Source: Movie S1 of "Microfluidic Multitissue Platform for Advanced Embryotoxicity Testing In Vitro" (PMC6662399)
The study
The authors build a microfluidic chip of connected hanging drops that holds mouse embryonic stem cell cultures and human liver microtissues in neighbouring drops, so that drugs can be tested for embryotoxicity with liver metabolism included.

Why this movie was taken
It documents the first step of the assay on the chip. Mouse embryonic stem cells (line ES-D3) were seeded as a suspension at 750 cells per drop, in drop compartments 3 mm across. In the protocol, the chip is kept horizontal, without flow, for the first 24 h, and cells settle to the liquid-air interface at the bottom of the drop. No drug treatment is stated for this movie. It is a single bright-field panel with no fluorescent marker; grey levels are transmitted light only. The printed clock runs from 0 h to 24 h. The caption gives a 30 min acquisition interval, but the file has 33 frames, so the exact spacing between frames is uncertain. Scale bar 200 µm.

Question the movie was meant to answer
What do the seeded stem cells do in the drop during the first day, in their arrangement, shape and outline?

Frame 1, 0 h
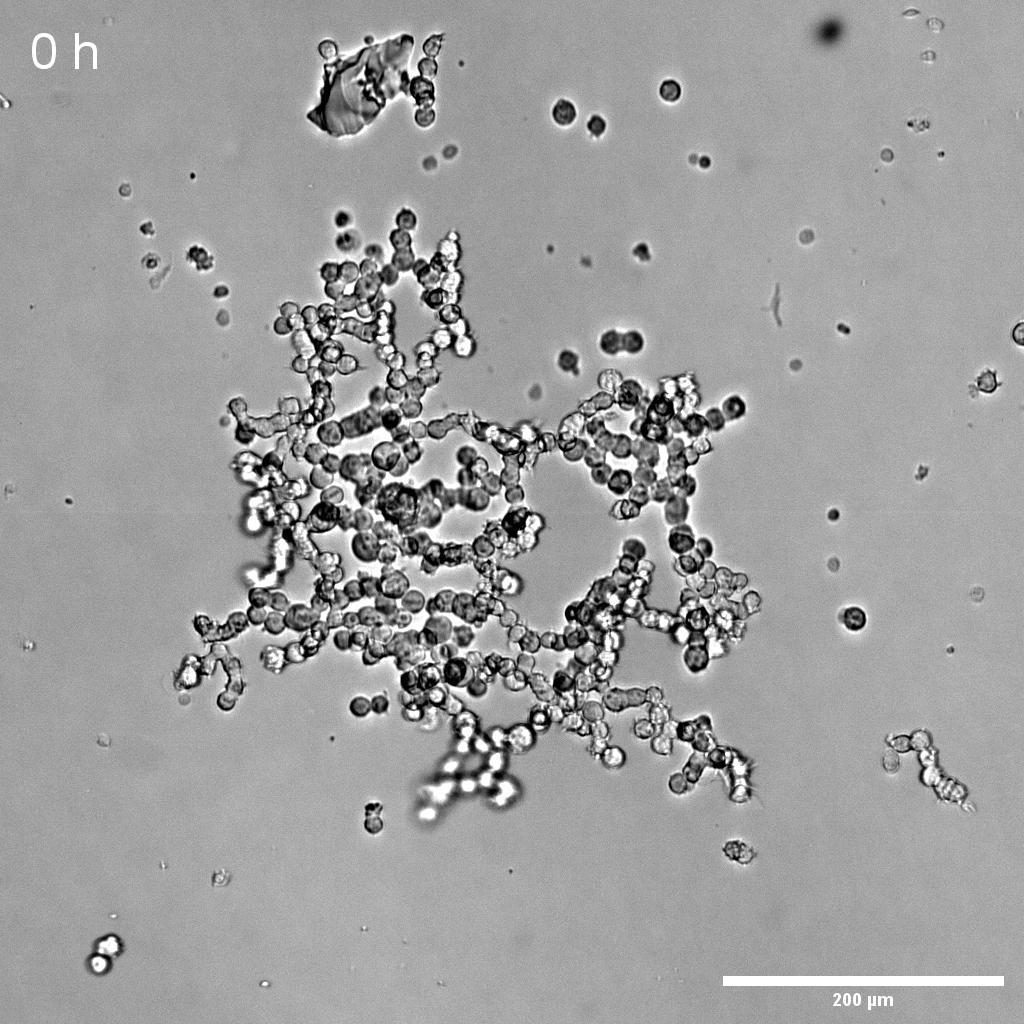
Mouse embryonic stem cells have settled to the liquid-air interface at the bottom of a hanging drop, where there is no solid surface to adhere to, so their neighbours are their main partners for adhesion. In other work, ES cells in this situation bind through E-cadherin, spread their contacts as cortical actomyosin tension falls there, and compact into an embryoid body, the aggregate from which differentiation starts. The curved drop floor helps by funnelling cells together. The movie probes whether and how 750 dispersed cells become one coherent tissue in a day, before any drug is involved.

At 0 h the population is gathered but not yet a tissue. Most cells already touch, forming a loose, branched network roughly 400 µm across, with chains one or a few cells wide around open, cell-free gaps. Individual cells, about 15 µm wide, remain round and separately outlined, so their contacts are small and compaction has barely begun. The open chains suggest that cells stuck where they met, during settling or on the interface, without yet rearranging. Differences in focus place some clusters at other heights. Singles, doublets and a short chain lie outside the network; some small, ragged bodies are probably dying cells or fragments.

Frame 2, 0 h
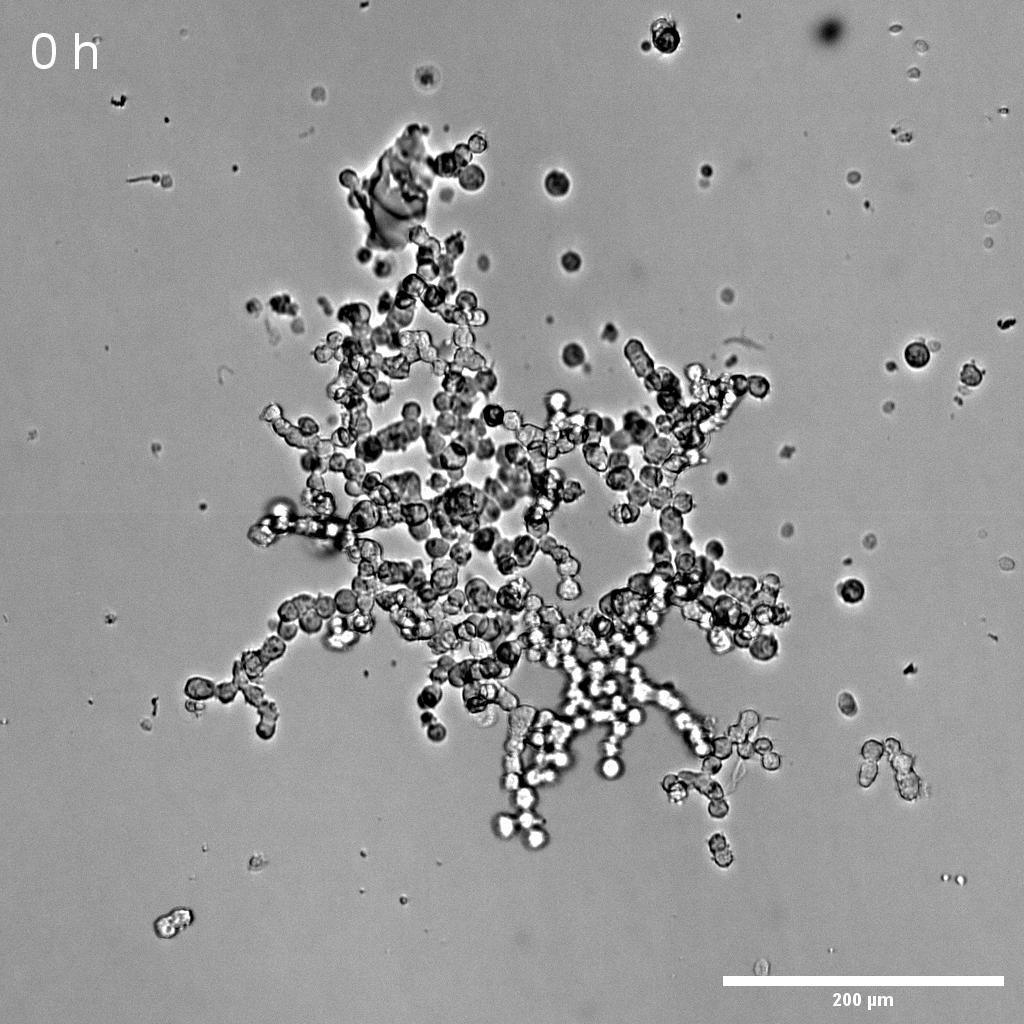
The loose network is starting to draw together by moving whole pieces and bending its chains, while most cells keep their neighbours. The larger part has shifted roughly 40 µm toward the smaller lobe, which barely moved, so the large cell-free gap between them has narrowed while the bridge of cells across its top holds. The contacts therefore already bear load. The gain is local, though: the area covered by cells falls only about 5%, because on the lower side a fringe of defocused chains now hangs well clear of the body, apparently at another height.

Outlying material is also coming in. The large non-cellular fragment now meets the network's upper chains, carrying cells with it, and an outlying doublet has drifted inward. Gravity along the curved drop floor, perhaps with weak fluid motion, probably drives much of this transport, because round, unattached cells have little to crawl on and most free particles also drift inward. The detached short chain has bent into a hairpin, which could reflect either new adhesion or drift. Some neighbouring cells share smoother outlines, hinting at contact spreading, but most remain round: this is gathering, with compaction still minimal.

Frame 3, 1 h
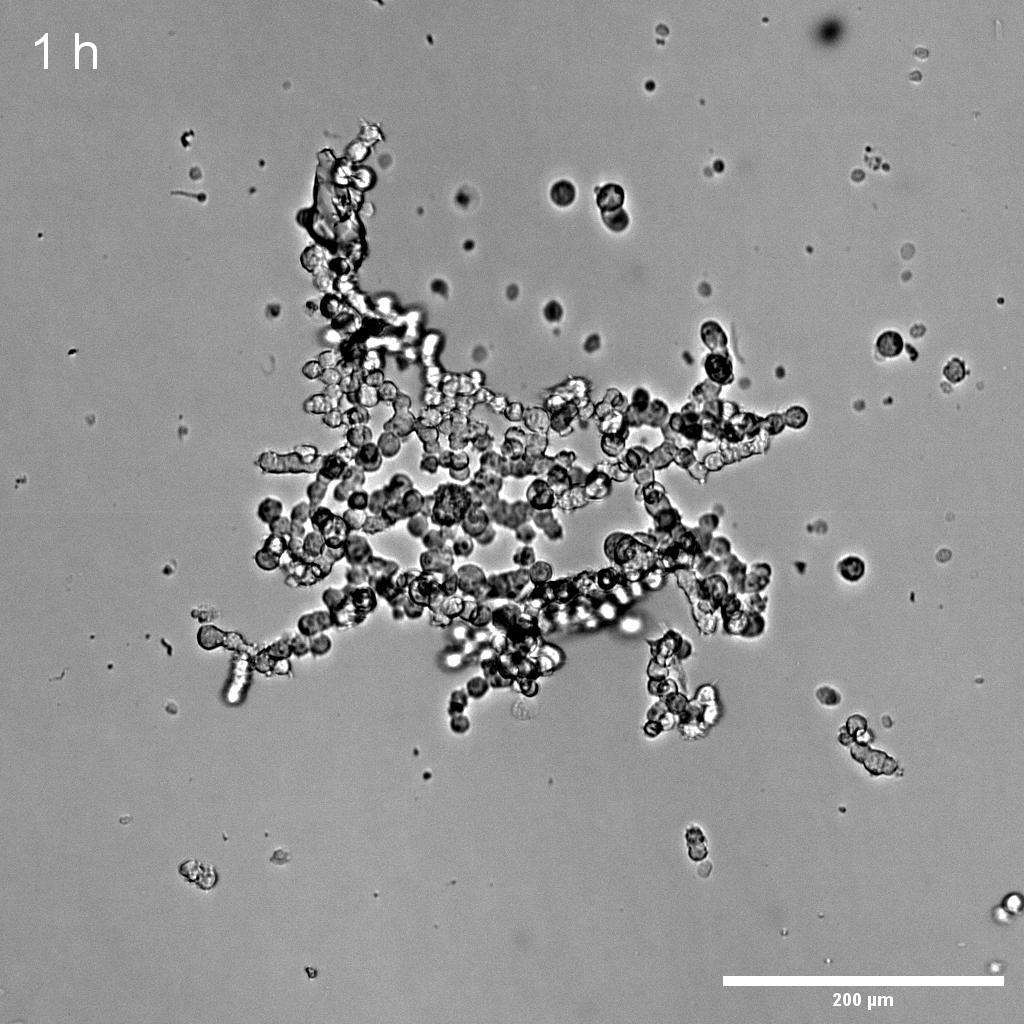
The stem cell network is folding in on itself, shortening mainly along one axis. The fringe of chains that dangled from one side has swung up against the main body, leaving a denser band of overlapping cells, and the cell-free gap beside the smaller lobe has flattened. The perpendicular span has hardly shrunk, so this is uneven collapse of a flexible mesh, not the even rounding expected once surface tension dominates. Gravity on the curved floor probably still does much of the work, with new contacts locking folds in place.

Outlying material supports that funnelling: a distant doublet has come about 40 µm closer, and the detached hairpin chain has also moved in, now more opened out. One branch that seemed to touch the network's edge is now a separate, tighter cluster, so that contact either failed or was only overlap in projection. Some chains have become smooth-sided rods, suggesting spreading contacts, but most cells remain individually round. Compaction still lags behind gathering.

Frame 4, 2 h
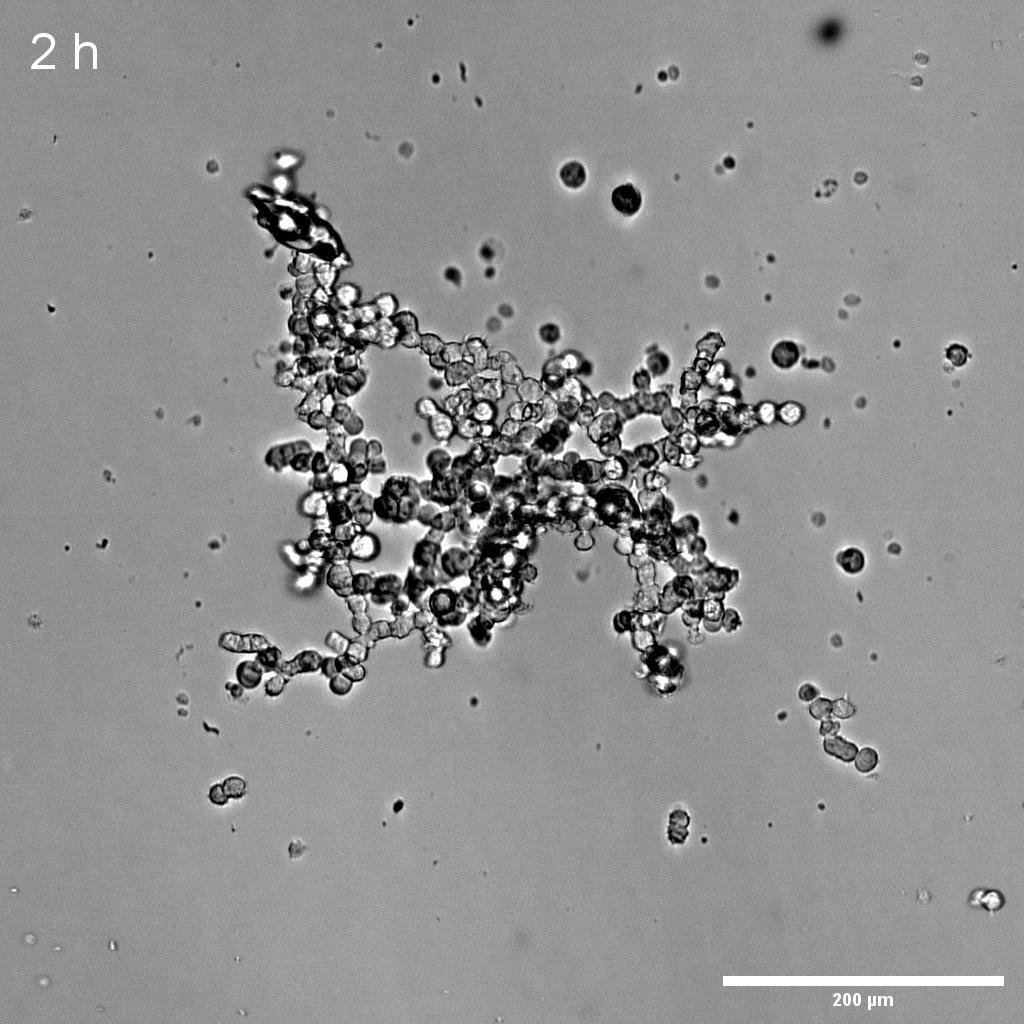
The stem cell network is condensing from within: cells are gathering into a crowded core while the outer arms stay extended. The dense band along one edge has moved inward by roughly 50 µm and now arches over an open bay. On the opposite side, a gap about 75 µm wide has opened between the core and a side column, spanned by a chain one to two cells wide.

Cells pulling on one another could open such a gap, because funnelling by gravity should mostly close gaps. The evidence does not separate the two, however: a free doublet with no contact to the network drifted about 60 µm inward over the same time, as far as the band itself moved. Settling or drift of heavy pieces on the curved floor could therefore supply the movement, with adhesion keeping the pieces linked. Cells in the bridging chains have flatter, broader shared borders, consistent with contacts spreading, though core cells still bulge individually.

The separate cluster now appears joined to the tip of a neighbouring arm, so recruitment continues.

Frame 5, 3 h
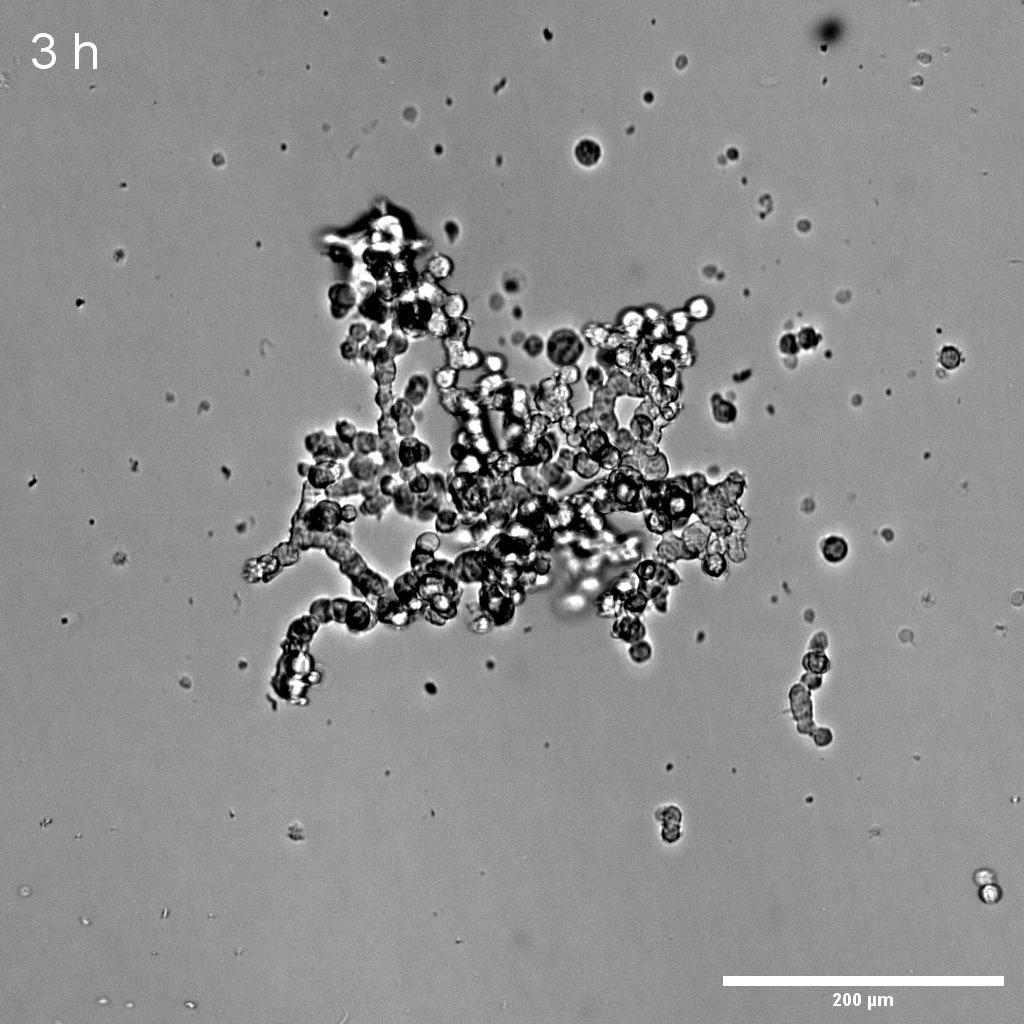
The stem cell network is folding inward as jointed arms, its width shrinking from roughly 415 to 360 µm and its height only slightly. The upper side arm, with the non-cellular fragment at its tip, has swung about 60 µm toward the core, steepening its bridging chain. The opposite arm has turned upward with its small cell ring still recognisable, so many neighbours stay attached while whole segments rotate.

The gap between core and side column that had opened by 2 h has largely narrowed, so it was a passing stage of the folding; gravity, drift and cell tension could all contribute. Strongly defocused cells now lie across part of the open bay, suggesting that folding is stacking the mesh into three dimensions, and the area covered by cells continues to fall.

One lower chain has become smooth-sided with faint internal borders, probably because its contacts have spread. Elsewhere most cells still bulge, so compaction remains local. The detached chain has straightened and edged inward, still unattached.

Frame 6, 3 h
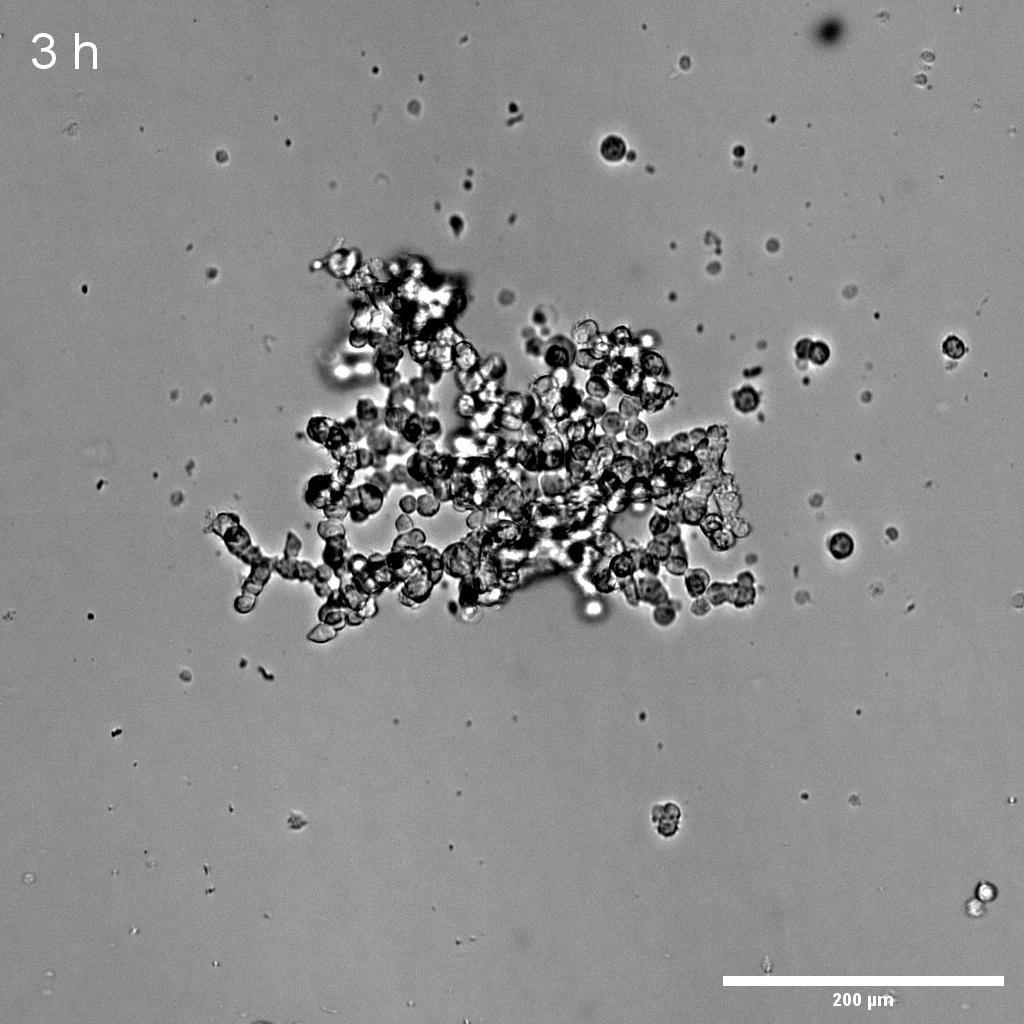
The stem cell network is now folding mainly along its other axis: its height falls from roughly 360 to 290 µm, while outer arms re-spread its width to nearly 395 µm. The arm carrying the non-cellular fragment has dropped toward the core, and the dangling lower chain has apparently swung outward into a forked arm. The small hole in the upper lobe has closed and overlapping cells have filled much of the lower bay, so the mesh is becoming denser and probably thicker.

The detached chain has left its former place and a similar short chain now touches the nearby edge, so it has most likely docked after travelling about 60 µm. Several single cells nearby drifted slightly outward, so funnelling is not uniform; multicellular pieces may settle downslope more readily than singles. The cohesive side patch keeps faint internal borders, consistent with broad contacts, but most cells still bulge: packing is advancing faster than compaction.

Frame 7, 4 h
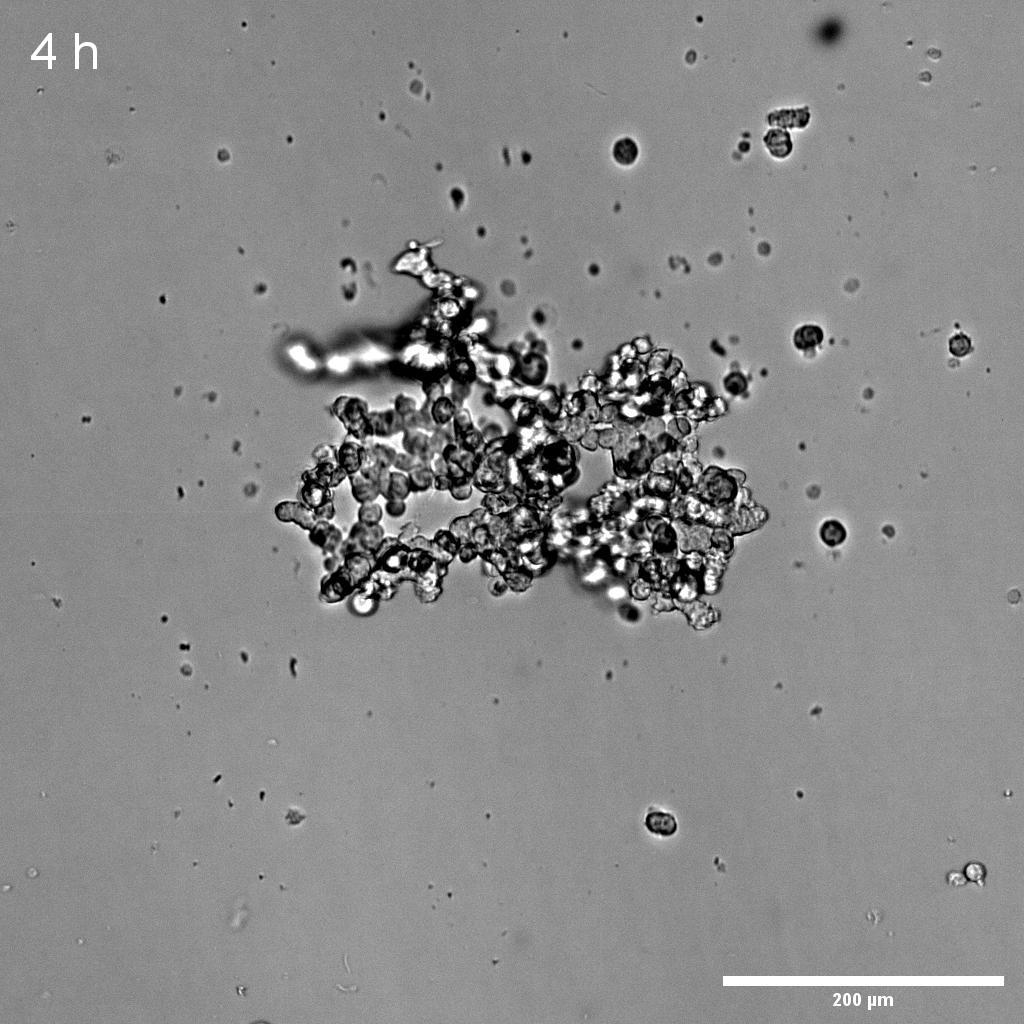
The stem cell mesh is drawing in at its ends and gathering into local knots: its width falls from roughly 395 to 350 µm while its height barely changes. The forked arm has mostly folded back, leaving a short stub, and the chain on the opposite side has apparently joined a denser lobe.

This lobe and the core now contain rounded, smoother clumps about 35 µm across with faint internal borders, suggesting that contacts spread first within small groups. Meanwhile, a gap of similar size has opened between core and lobe. Clumps pulling cells toward themselves could open it, but folding or drift could too; the opposite half keeps its holes and visibly bulging cells.

The upper clump has thinned into a narrow arm with a strongly defocused limb about 100 µm long, so part of the mesh probably sits at another height. Away from the network, one pair of side-by-side cells, about 32 by 16 µm at 3 h, has drawn into a body of about 22 by 19 µm, and the isolated doublet below the network has a smoother shared outline. Both fit pairwise compaction, though rotation could mimic it in a single view. A rod-shaped group and an adjacent round cell have newly come into view, still unattached.

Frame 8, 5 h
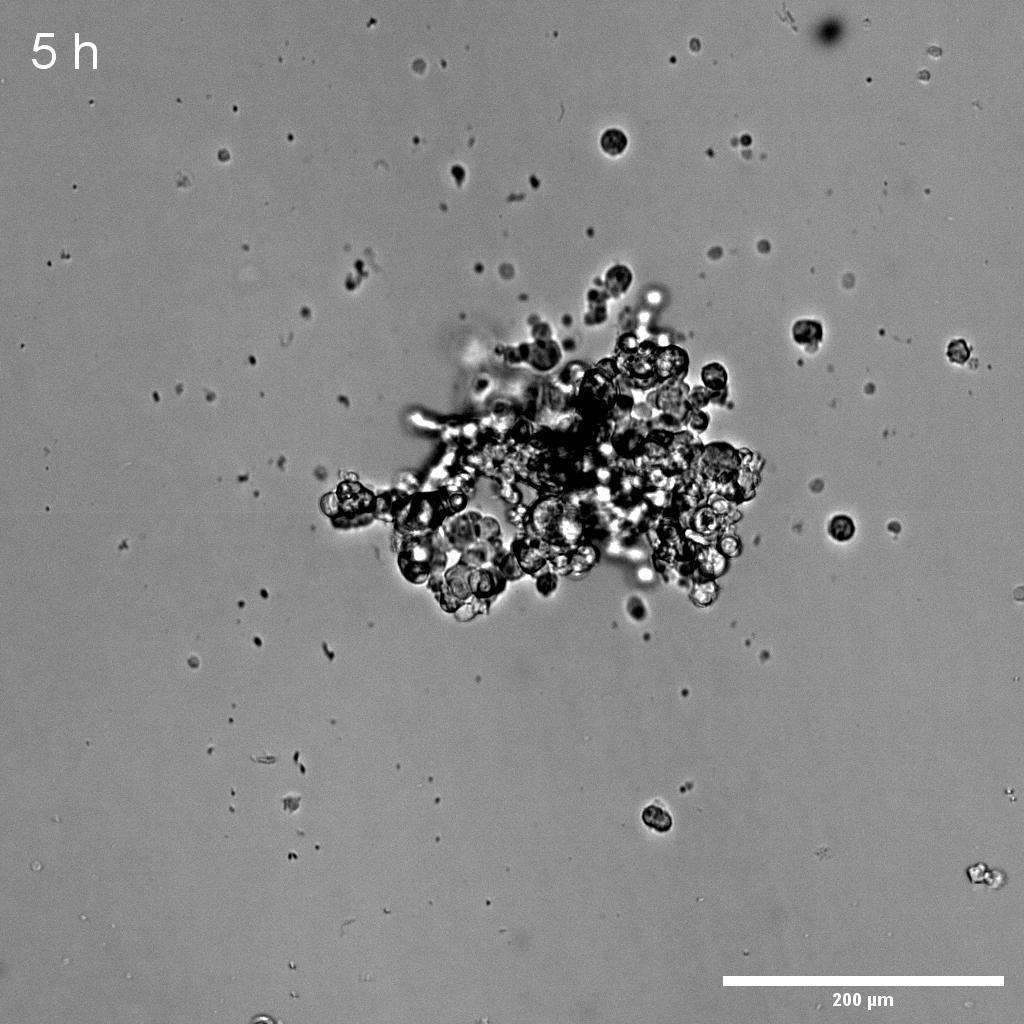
The stem cell mesh is collapsing from an open sheet into a thick, lumpy mass, shrinking from roughly 350 to 315 µm in width and 275 to 225 µm in height. The half that had kept its holes changes most: its chains have folded into a compact lobe beside one small remaining opening, while the opposite margin barely shifts. The arm carrying the fragment has swung in and is no longer distinct, and the gap between core and lobe has closed or been covered. The core now blocks much more light, consistent with cells stacking in depth.

Several clumps, up to about 45 µm across, have smooth, rounded outlines with faint internal borders, so compaction is probably spreading from local groups. Nearby isolated cells and the distant doublet moved only a few micrometres; this favours pulling through cell contacts over general drift, although gravity may still help fold heavier pieces. One single cell has reached the edge. The unattached rod-shaped group has left its former place, its destination uncertain.

